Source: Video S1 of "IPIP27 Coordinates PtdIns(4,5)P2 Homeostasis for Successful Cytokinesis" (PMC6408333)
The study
The authors use RNAi in cultured Drosophila S2 cells and human HeLa cells to test what IPIP27 does in cell division. dIPIP is the single fly version of IPIP27, a protein whose human forms bind OCRL1, an inositol 5-phosphatase that acts on the membrane lipid PtdIns(4,5)P2.

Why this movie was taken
To follow PtdIns(4,5)P2 live in control and dIPIP-depleted (dIPIP RNAi; 6 days of double-stranded RNA) S2 cells. The cells stably express GFP-Tubby, a biosensor that binds PtdIns(4,5)P2, and mCherry-tubulin, which labels microtubules. Top row: control; bottom row: dIPIP RNAi. Left column: GFP-Tubby (grey); middle: Tubulin-mCh (grey); right: merge (GFP-Tubby green, tubulin red). Spinning-disc confocal, 63x, about 25°C, z spacing 0.5 µm; whether frames are projections or single planes is not stated. One frame per min; the printed clock runs from 9 to 64 min, although the caption says 2.5 h of imaging. What time zero means is not stated. No scale bar is visible in the frames supplied.

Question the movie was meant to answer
Where is the PtdIns(4,5)P2 sensor in S2 cells during division, and does its distribution differ between control and dIPIP-depleted cells?

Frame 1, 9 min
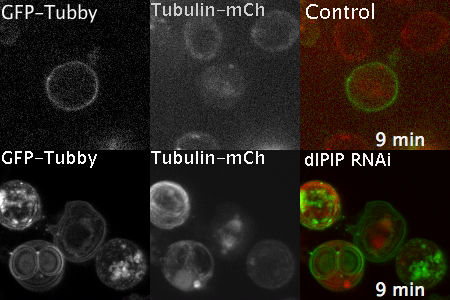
PtdIns(4,5)P2 helps define the inner face of the plasma membrane. In dividing cells it recruits proteins that tie actin to the membrane and anchor the cytokinetic furrow, so it has to be kept at the surface. OCRL1 removes its 5-phosphate, notably on endosomes, and human IPIP27 proteins bind OCRL1. The experiment asks whether losing fly dIPIP lets the lipid build up in the wrong place as cells divide.

The control cell is round, and GFP-Tubby follows its surface as one thin, fairly even rim with little signal inside, so detectable PtdIns(4,5)P2 is mostly at the plasma membrane. Its tubulin is a faint central cloud, probably a spindle.

The central dIPIP-depleted cell has a clearer two-lobed tubulin mass, consistent with a mitotic spindle. GFP-Tubby marks its bulging outline but also contours just beneath the surface and membranes around the spindle region. Two neighbours without obvious spindles hold bright internal clumps, so mislocalised sensor is not limited to mitosis. Another contains two large, ringed, tubulin-poor compartments, either vacuoles or paired nuclei, perhaps from an earlier failed division. The internal sensor suggests ectopic PtdIns(4,5)P2, though sensor aggregation could contribute, and the noisier control row rules out comparing absolute brightness.

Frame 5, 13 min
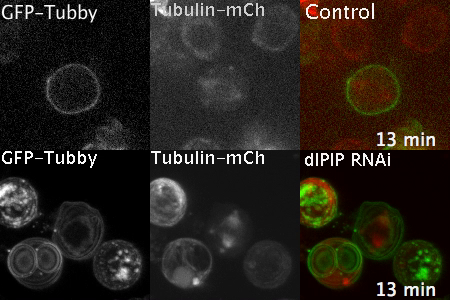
The control cell is probably entering anaphase. By 11–12 min its tubulin shows two masses lying close together across a narrow dim gap, as in a metaphase spindle with chromosomes in the gap; at 13 min the two masses lie on opposite sides of the cell, as expected if the spindle poles are moving apart. A focus shift could mimic this, so furrowing has yet to confirm it. GFP-Tubby still forms one continuous rim, with no detectable enrichment at the midzone, so detectable PtdIns(4,5)P2 stays at the plasma membrane.

The depleted cell's spindle also holds two tubulin masses with a dim gap, and their separation grows by less than a tenth from 9 to 13 min, consistent with metaphase. Sensor-positive membranes persist as nested layers outside a dark spindle zone. In other S2 cells, electron microscopy shows stacks of ER membrane around the metaphase spindle, discontinuous rather than a sealed envelope (PMC6003134), so these layers may be similar membranes carrying the sensor. The neighbour's clumped sensor rearranges into more separate spots, which suggests mobile compartments but does not exclude aggregates. The paired ringed compartments stay stable.

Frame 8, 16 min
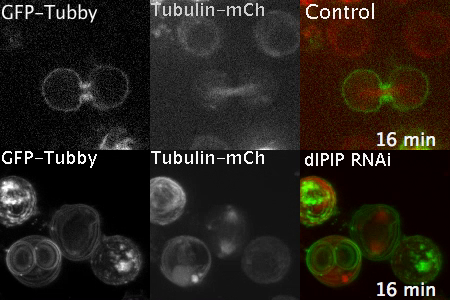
The control cell goes from anaphase to a deeply ingressed furrow in about two minutes, supporting the earlier anaphase reading. It elongates at 14 min, indents on both sides at 15 min, and by 16 min is two rounded daughters joined by a narrow neck. Its microtubules now form a compact bundle through the neck, as expected of a central spindle. In Drosophila cells, such bundles help activate Rho1 at the equator, which drives actomyosin contraction. GFP-Tubby stays at the surface but brightens at the neck only once it is narrow. PtdIns(4,5)P2 may be concentrating there, as the same sensor does at furrows of related fly cells (PMC3758542), where it could help anchor anillin and septins, though folded or crowded membrane would also brighten the signal.

The depleted cell has probably entered anaphase too: its polar tubulin masses move about 40% farther apart between 13 and 16 min, with faint fibres between them. Its sensor-positive internal layers persist around a lengthening spindle zone, and no furrow is visible yet. Its anaphase starts only about a minute after the control's, and the control was already indenting two to three minutes into anaphase. Furrowing may therefore be starting late, though one minute of lag in one cell is weak evidence.

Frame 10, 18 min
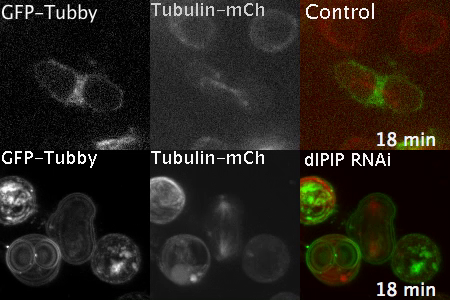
The control daughters have moved past rapid furrowing and are reshaping while still linked by microtubules. Their central bundle is strong at 17 min and dimmer at 18 min; a single dim minute cannot separate maturation toward a midbody from a small change of focus. GFP-Tubby spreads from the neck onto the facing daughter surfaces and fills the cleft, while the far poles stay thin and become ragged. The daughters also lose their round shape, so they may be starting to respread, with ruffled or overlapping membrane adding to the signal. This weakens the case for PtdIns(4,5)P2 enrichment confined to the furrow.

The depleted cell's anaphase is now clear: its poles move farther apart, fibres span the gap, and the whole cell lengthens. A shallow, lopsided waist appears by 18 min, so it can elongate its spindle and begin to indent. Its sensor-positive inner layers bend along with the surface, and internal sensor persists, so entering anaphase has not cleared it. Whether the furrow can finish remains open.

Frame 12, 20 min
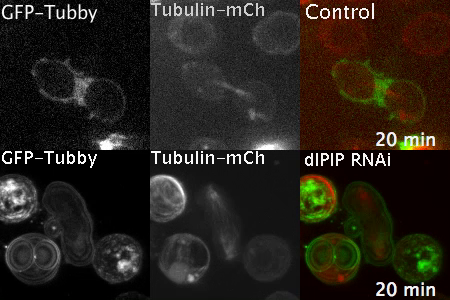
The dIPIP-depleted cell keeps elongating through anaphase, but its furrow is not closing. Its poles move farther apart, with fibres still spanning between them. Yet the shallow dent on one flank flattens out by 20 min, and the cell bends so that only the opposite flank is concave. There, the equatorial bulge rounds up into a sensor-rimmed lobe with a bright internal spot, perhaps a bleb where the cortex has weakened or detached, although its connection to the cell is unclear. The control took about two minutes from elongation to a deep furrow, so ingression looks slow or unstable here. In other fly cells, loss of OCRL puts PtdIns(4,5)P2 on enlarged endosomes and makes furrows abort (PMC4278560). The nested sensor-positive layers persist.

One control daughter rounds up at 19 min while its sister stays oval, and small surface spikes appear by 20 min. Their microtubule bundle is bright at 19 min and shorter by 20 min, as the midzone compacts. GFP-Tubby still concentrates where the daughters face each other.

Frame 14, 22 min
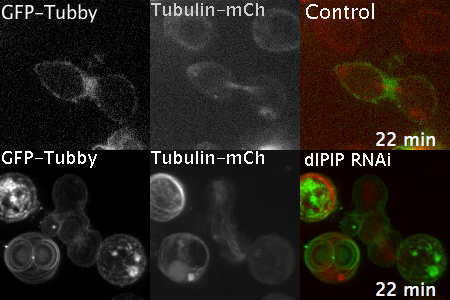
The dIPIP-depleted cell now contracts abruptly, but in the wrong pattern. It is still one elongated body with only slight dents at 21 min, then by 22 min it is pinched on either side of a bulging middle segment, leaving three lobes in a row. This comes about eight minutes after its anaphase began, against three to four for the control's deep furrow. The cortex can therefore constrict strongly, but the constriction is late and is not gathered into one equatorial furrow. Its microtubules, nearly straight at 21 min, now bend through the lobes, probably buckled by the contracting cortex. Either two furrows are competing or one is sliding along an unstable, blebbing cortex. Sensor-positive inner contours remain in the lobes, with no bright band at either constriction. Ectopic PtdIns(4,5)P2 might misdirect cortical anchoring, but one cell cannot show this.

The control daughters stay joined by one microtubule bundle. GFP-Tubby becomes more compact around their single neck, and one daughter tapers toward its far pole, where tubulin gathers. Its sister also holds a bright tubulin focus away from the neck, so each daughter probably keeps a microtubule array at its former spindle pole.

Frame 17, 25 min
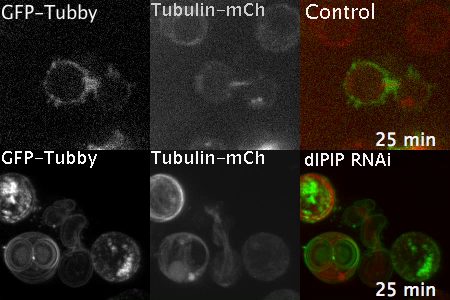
The dIPIP-depleted cell's cortex is still contracting without settling its shape. Its upper polar lobe shrinks at 23 min and is lost from view by 24 min, while the side lobe enlarges and the far daughter-like lobe rounds up. Some cytoplasm may be squeezed from one compartment into the next, but the cell's total in-focus tubulin also falls by about a fifth from 22 to 25 min. Since the protein cannot vanish that fast, the polar lobe has probably swung partly out of focus rather than simply emptied. The side lobe's growth still makes it likely a bleb continuous with the cell. Of the two constrictions seen earlier, the one beside the round lobe deepens to a thin neck by 25 min, so closure may yet occur there, well away from the cell's middle. Microtubules still thread that neck, kinked toward the missing pole. Double sensor contours persist in the lobes, and a neighbour's internal clumps gather along one side.

The control has a stable bridge: the bright part of its microtubule bundle shortens into a rod, consistent with early midbody formation, with a thinner tail reaching into one daughter. GFP-Tubby stays concentrated around it. The tapered daughter rounds up and grows surface spikes, so that taper was transient; its sister dims, probably by leaving focus, but keeps bright tubulin foci away from the bridge.

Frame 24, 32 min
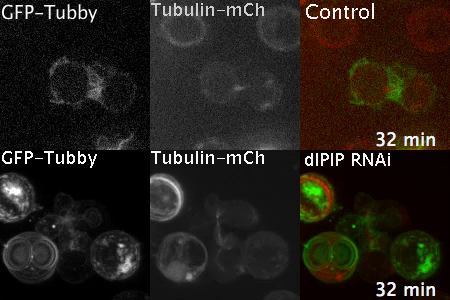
The dIPIP-depleted cell sprouts a cluster of blebs around its middle while its furrow remains unresolved. By 27 min its lobes radiate from a common centre, and from 29 to 32 min rounded, sensor-rimmed protrusions, some on narrow stalks, swell and change shape from minute to minute. Pressure from the contracting cortex is probably pushing membrane out wherever its attachment to actin is weak. In actin-labelled cells of the same study, dIPIP loss also causes blebbing after anaphase, mainly near the equator.

The polar part of the cell has not been lost. At 27 min a large, tubulin-filled body with a faint sensor rim appears beside the upper spindle pole, and by 32 min it is a clear oval. The round lobe at the other end dims out of focus from 26 min and returns by 32 min, as the cell's total in-focus tubulin recovers. The two daughter-like bodies therefore probably swung out of the focal plane while blebs grew between them. The kinked microtubule array narrows into a thin bundle between them, so midzone bundling survives despite the unstable cortex. Hazy sensor signal remains inside, but overlapping blebs make internal and surface membrane hard to separate.

The control's bridge matures: its microtubule rod, still tailed until 28 min, is a compact spot by 29–32 min, supporting midbody formation. GFP-Tubby stays concentrated around it, and the daughters remain two bodies. Separation is not yet visible.

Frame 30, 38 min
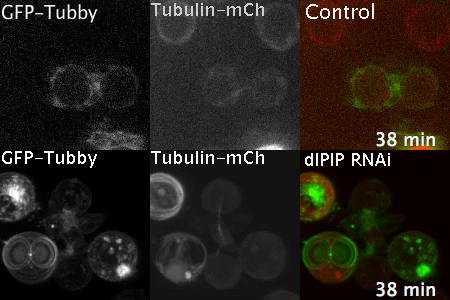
The dIPIP-depleted cell partly recovers from its blebbing and reorganises into two rounded bodies joined by a long, irregular bridge. The upper body, an oval beside the pole at 32–33 min, moves back into line with the spindle axis and is nearly round by 34–35 min; the opposite body rounds up too. The blebs between them subside unevenly: one side lobe becomes a limp, pointed flap, while the lobe with the bright internal spot persists. Cortical pressure has probably dropped as contraction eases and actin reattaches to the membrane, so the blebbing was a severe but largely passing disruption.

Microtubules straighten into a thin bundle running from the upper body through a swollen middle segment, and a finer strand continues through the lower neck to the other body. The constrictions at either end thus leave a membrane-rich remnant in between. GFP-Tubby is concentrated there and near the lower neck, but crowded membrane could explain that. Sensor spots are visible in the upper body, and a neighbour's clumps become more compact.

The control's microtubule spot stays compact through 36 min, then stretches into a dimmer, oblique rod at 37–38 min as the daughters shift, too brief a change to indicate abscission.

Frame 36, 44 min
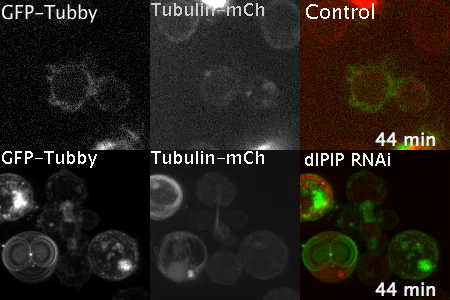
The dIPIP-depleted cell is settling into a late cytokinesis-like state, but its bridge is still split into segments. By 43–44 min its microtubules have straightened into one taut bundle that leaves the upper body, passes the upper constriction and splays inside the rounded middle segment. The finer strand through the lower neck weakens from 38 min and is barely detectable at 44 min, so microtubules there may have been lost or left focus; this does not show a cut. GFP-Tubby gathers into a compact collar around the upper bundle, with a weaker patch at the lower neck. PtdIns(4,5)P2 can therefore still be present at the constrictions, although folded membrane remains an alternative. The limp side flap rounds up by 44 min, probably as it reseals or regains cortical tension. A neighbour's internal sensor compartments keep rearranging.

The control daughters remain joined: junctional tubulin is weak from 39 to 41 min, but a thin line spans the bridge at 42 min, so the fading was not abscission. Several tubulin foci sit in one daughter, one of them beside the junction at 44 min. GFP-Tubby still concentrates around their junction.

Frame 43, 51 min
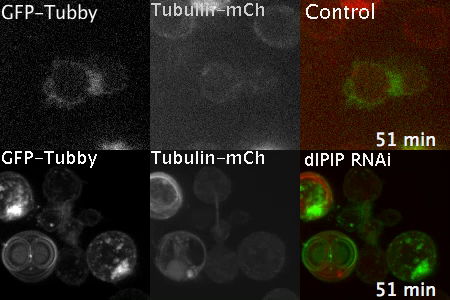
The dIPIP-depleted cell stalls rather than resolves: seven minutes on, its two rounded bodies are still joined through the same segmented bridge. One microtubule bundle still runs from the upper body into the middle segment, but the splay at its far end shrinks to a small tubulin patch as that segment loses its round, rimmed outline and about a fifth of its tubulin signal. Cytoplasm may be draining from it, though focus could contribute. GFP-Tubby's compact collar lasts to about 47 min, then spreads into a hazy web between the lobes, so a tight ring of PtdIns(4,5)P2 is not being maintained there; ruffling bridge membrane could explain the haze. One side lobe shrinks and puckers, while the other keeps its internal sensor spot. Neighbours' sensor clumps keep reshaping, and the paired ringed compartments stay unchanged.

The control daughters also remain together: a thin tubulin line crosses their junction at 49–50 min and is still faintly present at 51 min, as one daughter dims out of focus. GFP-Tubby stays concentrated between them, sharp at 49–50 min and a broad patch at 51 min, probably from ruffled, overlapping membrane. Abscission is not shown.

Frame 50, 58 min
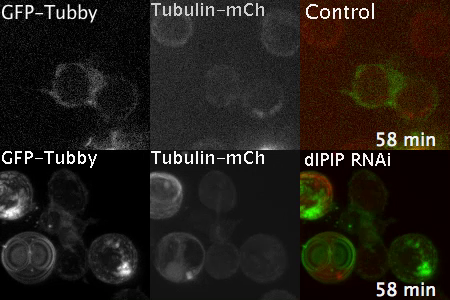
The dIPIP-depleted cell keeps its bridge without visibly separating, though the bridge is becoming less orderly. Its microtubule bundle runs through the middle segment to the lower neck at 53–54 min, still enters that segment at 56 min, but is faint and diffuse by 57–58 min. The microtubules may be disassembling or leaving focus; earlier fading was often focus, so this is not abscission. The bodies move no farther apart, and GFP-Tubby still forms a hazy web between them. The shrinking side lobe rounds up again at 53 min, then flattens into a spiky sheet against the bridge by 55–57 min, while the upper body briefly becomes angular. Blebbing has probably given way to actin-driven ruffling as the cell exits mitosis, even though the bridge is unresolved. Neighbours keep their internal sensor clumps.

The control daughters also ruffle, and one swings around its sister. Both hold tubulin foci near their far edges, brightest in the swinging daughter at 53 and 56–58 min, perhaps microtubule arrays at the former spindle poles; similar foci have come and gone since early cytokinesis. A thin tubulin strand still crosses their junction at 52–54 and 56 min and is not clear at 58 min, while GFP-Tubby stays broad there, so separation remains unproven.

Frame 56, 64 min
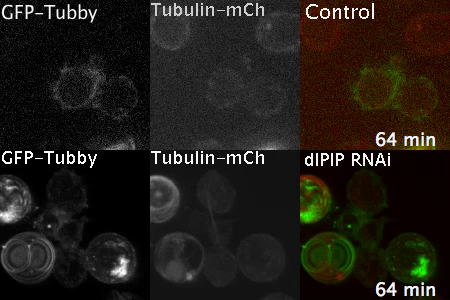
The dIPIP-depleted cell ends the movie still in its abnormal, segmented bridge. Its microtubule bundle sharpens again from 59–61 min and by 64 min runs from deep in the upper body through the middle segment toward the lower neck, so the fading at 57–58 min was not lasting disassembly. The middle segment also regains a sensor-rimmed outline, but it holds only about half the tubulin signal it had at 44 min, more than the bodies' modest dimming explains, so it has probably lost contents, though focus may contribute. The upper body stays spiky, consistent with continued ruffling. Neighbours' internal sensor clumps persist, as does the bright spot in the side lobe.

The control daughters remain touching, one of them still spiky. GFP-Tubby at their junction weakens and narrows toward a line along the facing membranes, with a patch at one edge. The far-edge tubulin foci dim at 60–62 min and one is visible again at 63 min, so their disappearance was probably focus. No junctional bundle is clear, but abscission remains unproven; in another control cell of the same study, a bridge bundle lasted more than an hour after furrowing.

Overall, the control's sensor stays mainly at the surface, whereas the depleted cells carry internal sensor too and the dividing one furrows unstably. That fits dIPIP helping to restrict PtdIns(4,5)P2 to the surface, but one division per condition cannot establish cause.

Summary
PtdIns(4,5)P2 helps attach actin and the contractile ring to the plasma membrane, while spindle microtubules position the furrow. The control cell goes from a metaphase spindle (11–12 min) to probable anaphase (13 min) and a deep furrow by 16 min. Its microtubule bundle shortens into a midbody-like spot by 29–32 min, a thin strand crosses the junction as late as 56 min, and its daughters stay paired to 64 min without visible proof of abscission. The dIPIP-depleted cell enters anaphase about a minute later (14 min) and elongates, but a shallow dent flattens by 20 min. At 22 min, about eight minutes into anaphase, it pinches at two places, leaving three lobes. One polar lobe drops from view at 24–26 min, partly by leaving focus, and reappears beside its pole at 27 min. Blebs dominate at 27–32 min, probably because contraction pushes membrane out where its actin attachment is weak. By 34–35 min two rounded bodies have formed, joined by a segmented bridge that remains at 64 min. The cell can therefore contract, but does so late and not in one stable furrow.

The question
The movie answers partly. In the control, GFP-Tubby stays mainly at the plasma membrane: a thin rim at 9 min, then a stronger signal on the neck and facing daughter membranes (16–25 min), where folded membrane may contribute. In the depleted cells, the sensor also lies inside: nested contours in the dividing cell (9, 18 and 25 min), and bright clumps in neighbours that persist to 64 min. The distribution therefore differs, consistent with dIPIP restricting PtdIns(4,5)P2 to the surface. It also resembles fly cells lacking OCRL, where the lipid collects on enlarged endosomes and furrows abort (PMC4278560), and the same study reports PtdIns(4,5)P2-rich vacuoles across many dIPIP-depleted cells. The sensor still reaches the bridge at 44 min. Here, one division per condition, unequal signal quality, possible sensor aggregation and no rescue leave cause unproven. A companion movie shows a depleted cell blebbing and then becoming a single body with two nucleus-like areas; this one stays bridged, so its outcome is open.

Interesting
1. Sensor-positive layers surround the spindle zone and bend with the elongating depleted cell (9–18 min). S2 cells have discontinuous ER stacks around the spindle (PMC6003134), so these could be ER membranes carrying ectopic PtdIns(4,5)P2. The layers are clear; their identity is a guess. Test with ER and endosome markers and a binding-dead Tubby.

2. One depleted neighbour keeps two large, sensor-ringed compartments throughout, with less tubulin than the surrounding cytoplasm. They could be vacuoles, as reported in the same study, or two nuclei after failed cytokinesis. I am confident of their stability but not of their identity. Test with DNA, lamin and Rab or lysosomal markers, and count their frequency against controls.

3. The depleted cell's in-focus tubulin falls by about a fifth as its polar lobe disappears (22–25 min) and largely returns by 32 min, so the lobe was probably displaced more than emptied. The bridge's middle segment instead loses about half its tubulin from 44 to 64 min, as if its contents drain slowly. I am fairly sure of the first and less sure of the second because of focus. Test with full z-stacks, actin and myosin reporters, and photoactivated cytoplasmic dye.

